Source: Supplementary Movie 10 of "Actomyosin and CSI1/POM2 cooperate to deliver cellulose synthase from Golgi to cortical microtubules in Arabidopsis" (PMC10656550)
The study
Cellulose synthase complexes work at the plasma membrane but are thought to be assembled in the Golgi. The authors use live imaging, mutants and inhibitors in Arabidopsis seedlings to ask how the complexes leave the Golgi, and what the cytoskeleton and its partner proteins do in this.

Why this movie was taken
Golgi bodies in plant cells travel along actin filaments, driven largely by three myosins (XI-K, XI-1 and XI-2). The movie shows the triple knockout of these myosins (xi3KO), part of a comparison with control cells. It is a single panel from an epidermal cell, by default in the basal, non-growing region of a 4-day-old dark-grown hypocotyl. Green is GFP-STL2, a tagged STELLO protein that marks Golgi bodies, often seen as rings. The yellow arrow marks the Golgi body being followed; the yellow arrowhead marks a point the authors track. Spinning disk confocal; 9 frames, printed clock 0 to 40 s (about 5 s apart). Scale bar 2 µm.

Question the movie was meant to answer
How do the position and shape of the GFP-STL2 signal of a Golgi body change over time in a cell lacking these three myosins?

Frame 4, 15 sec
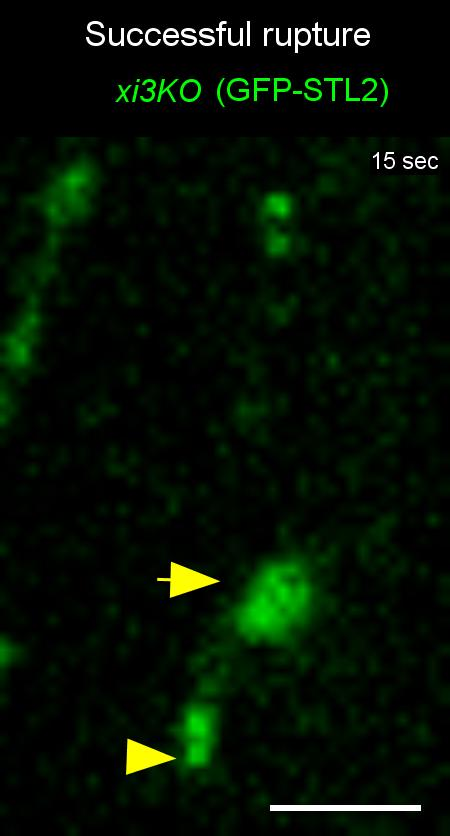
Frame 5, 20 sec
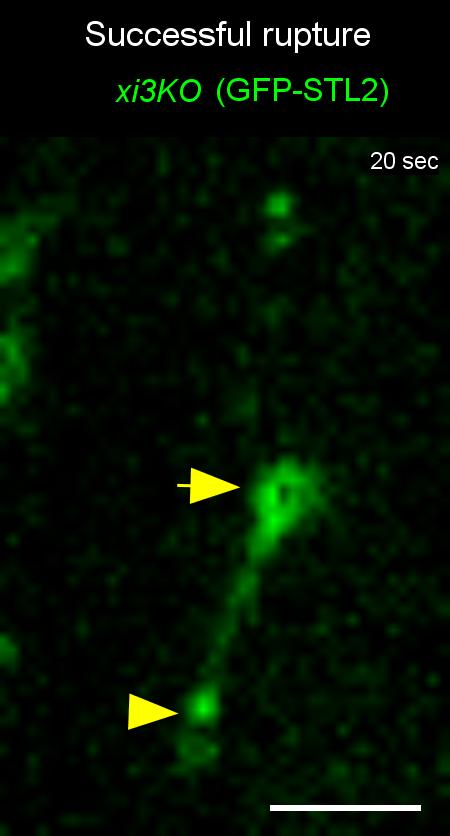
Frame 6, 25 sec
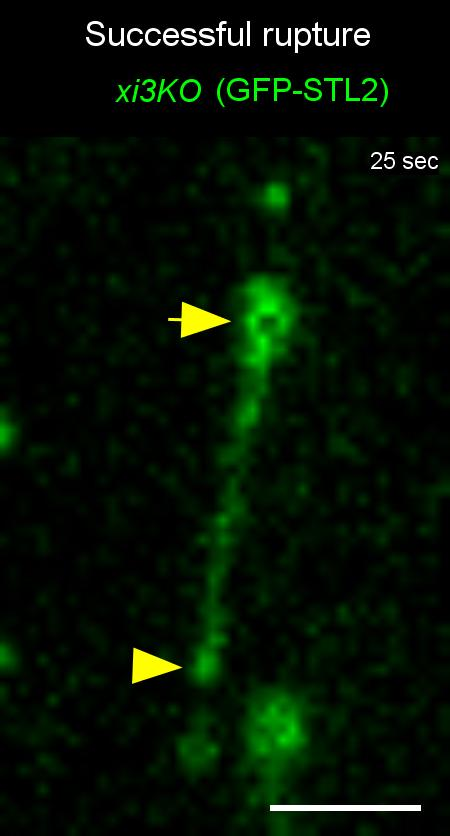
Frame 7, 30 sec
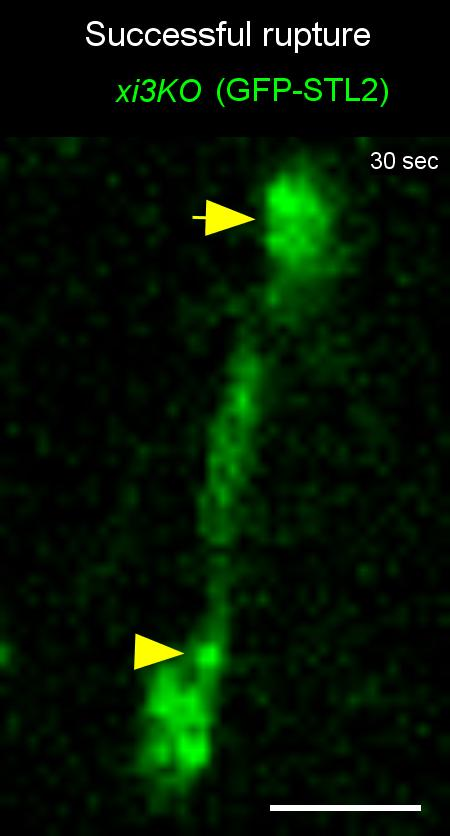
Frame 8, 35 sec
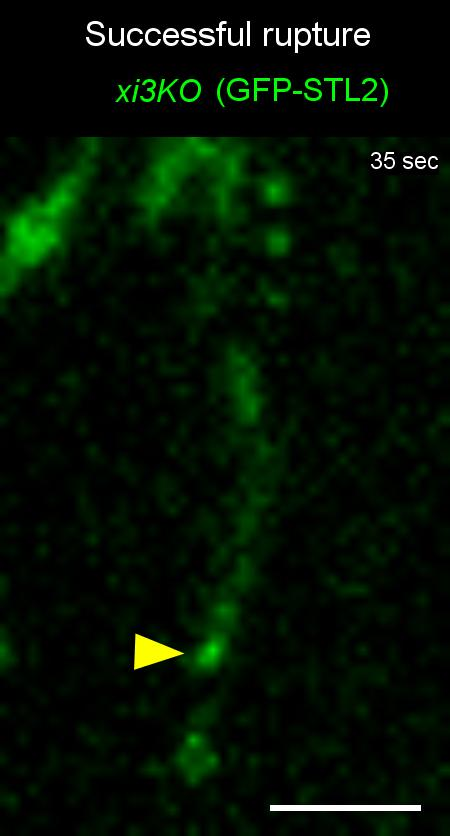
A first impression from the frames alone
Small hollow STL2 compartment at the anchor: a torn-off mini-cisterna, or a pre-existing compartment that served as the anchor. Seen: one of the two distal spots at 15 s becomes a dimmer, wider structure about 0.5 µm across at 20 s. It often has a dim centre (20, 25, 35, 40 s) and hardly moves, although the tether slides away from it and a neighbouring Golgi body passes over it. At 0 s the followed body covered this place, so its prior presence cannot be excluded. Inference, two options: membrane torn from the rim relaxes into a ring-like mini-cisterna that could seed a new Golgi element, or a stationary STL2 compartment (such as an entry or ER-exit-site-associated one) was already there and the Golgi rim was stuck to it. The second would make the anchor itself a membrane compartment rather than only a microtubule.

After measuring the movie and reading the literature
Golgi tail leaves a second membrane scrap
In one event, a dim patch about half a micrometre wide stayed where a Golgi body's membrane tail had first stuck, while the marked tail end slid on and left its own remnant; the patch is real, but whether it is hollow, and whether it was there before the tail, could not be settled.

Golgi bodies in these cells stick at the cell cortex, move on, draw out a tail, and leave a small cellulose-synthase compartment when the tail breaks. The reader noticed that in this myosin mutant something also stays where the tail was first attached. This rests on one event in one cell; six rupture events in five other movies do not show it.

The decisive tests are missing. There are no frames before the Golgi body arrives, no second marker, and the tail parts within one 5 s step.

The object is real. At 15 s the tail end is two beads, the lower about 0.3 µm across. At 20 s a dim patch of about 0.5 µm lies there and stays to 40 s within image jitter, while the upper bead slides away. Stationary spots remain narrow. The patch is visible in the published Fig. 3a at 20 and 25 s, where the drawing shows one dot.

The hollow centre is not secure. Rings and filled discs fit almost equally, with a slight lean to rings, and the dip is far weaker than in real Golgi rings in this movie. Nor is the size special: remnants elsewhere measure about 0.3 to 0.6 µm, one longer.

Its origin stays open. The simplest account is that the tail parted between its beads, the far piece spread, and the rest slid and stuck again. Signal before and after is roughly equal, though measured in two ways. Against this, fits at 5 and 10 s accept a wide disc under the bright tail that is stronger than in control beads, and 15 s is marginal. The 5 s fit is poor and the disc sits at its limit, so this is weak evidence, but it points towards something wide already there: a pre-existing compartment, or a broad tail foot. I give tail breakage about one half and a pre-existing compartment about one third.

The paper already reports tail rupture, sliding ends and splitting compartments, and draws an inhibitor-treated tail breaking mid-way. Its arrowhead changes beads between 15 and 20 s, so the piece left behind goes unmentioned in the text, legends and methods passages I read. Stationary entry compartments that regrow Golgi stacks are known from drug-treated tobacco cells; nothing identifies this patch as one.

What is left as new is small: one undescribed second remnant. It would matter more if the anchor were itself a membrane compartment. Recording the site before a Golgi arrives, with CSI1 and cis-Golgi markers, would decide it.

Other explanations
A. STL2 compartment already at the site, serving as or lying at the anchor (about 33%). For: the followed Golgi covers the site at 0 s; a dim template can be hidden under the tail at 5-15 s after a 3-6 px shift at 5 and 10 s, less than jitter (15 s needs -15 px in y for best fit); free disc amplitude 67 at 5 s and 54 at 10 s exceeds all negative controls (stationary beads 6-31, sliding bead 1, 9, 33), and 38 at 15 s is marginal; fit gain 51, 11, 19 against up to 21 in controls, so only 5 s clearly exceeds. Against: the 5 s fit is poor (rms 16.5), includes the Golgi body, and its disc sits at the edge of the allowed range (x=186); at zero shift the template misfits (right flank 17 at 5 s against 52 later). A wide disc before 20 s could equally be part of the tail foot itself. In Movie 2 an STL2/CesA6 spot lies near the later tail end at 10 s, unresolved.
B. Ordinary compact remnant that tilted, went slightly out of focus alone, or jiggled during exposure (about 14%). For: dimmer and wider together. Against: stationary puncta in the same field remain narrow; it lasts 20 s.
C. Unrelated compartment arriving by chance, or part of the second Golgi body (about 3%). Against: appears at the bead's position before that body arrives and remains after.
Separate from origin: a hollow mini-cisterna (not established) able to seed a Golgi body (untested). GECCO or ER-exit identity: no marker here.

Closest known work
PMC10656550 (opened; source, nearest): Golgi tails anchor, stretch, sometimes slide, break, and leave STL2/CesA6 compartments; compartments split; a PBP tail is drawn breaking mid-way. Left as new: in one xi3KO event, a second, broader patch stays at the first attachment site, visible in Fig. 3a but undescribed in what I read.
PMC4906169 (opened at keyword passages): STL proteins mark ring-shaped Golgi with partial cis and trans marker overlap; no tails in those passages.
PMC7752856 (opened at keyword passages): GECCO, cis-Golgi puncta near ER exit sites after brefeldin A in tobacco BY-2 cells, from which stacks regrow; different markers, cells and drug, no tail anchored to one.
PMC5853478 (not opened; search excerpt): AtCASP in ER-Golgi tethering. PMC5665954 (not opened; search excerpt): animal RAB6 carrier fission by motors.

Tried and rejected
General focus change: rejected. Noise: rejected; the patch is also in the published figure. Passing Golgi as source: rejected. Hollow ring: not established; a first simulated disc predicted a bright centre (+16), which favoured a dim centre, but it was narrower than the best-fitting discs, so I do not rely on it. Excluding pre-existence: failed; the negative control now run speaks mildly for a wide object before 20 s, so rival A was raised. 'Other products are compact': narrowed, since measured sizes overlap 0.5 µm; one Movie 11 product and Movie 7's automatic picks on the Golgi itself were not counted. My size search in a check failed to pick one Movie 11 arrowhead (peak 1). An early crop missed the site.

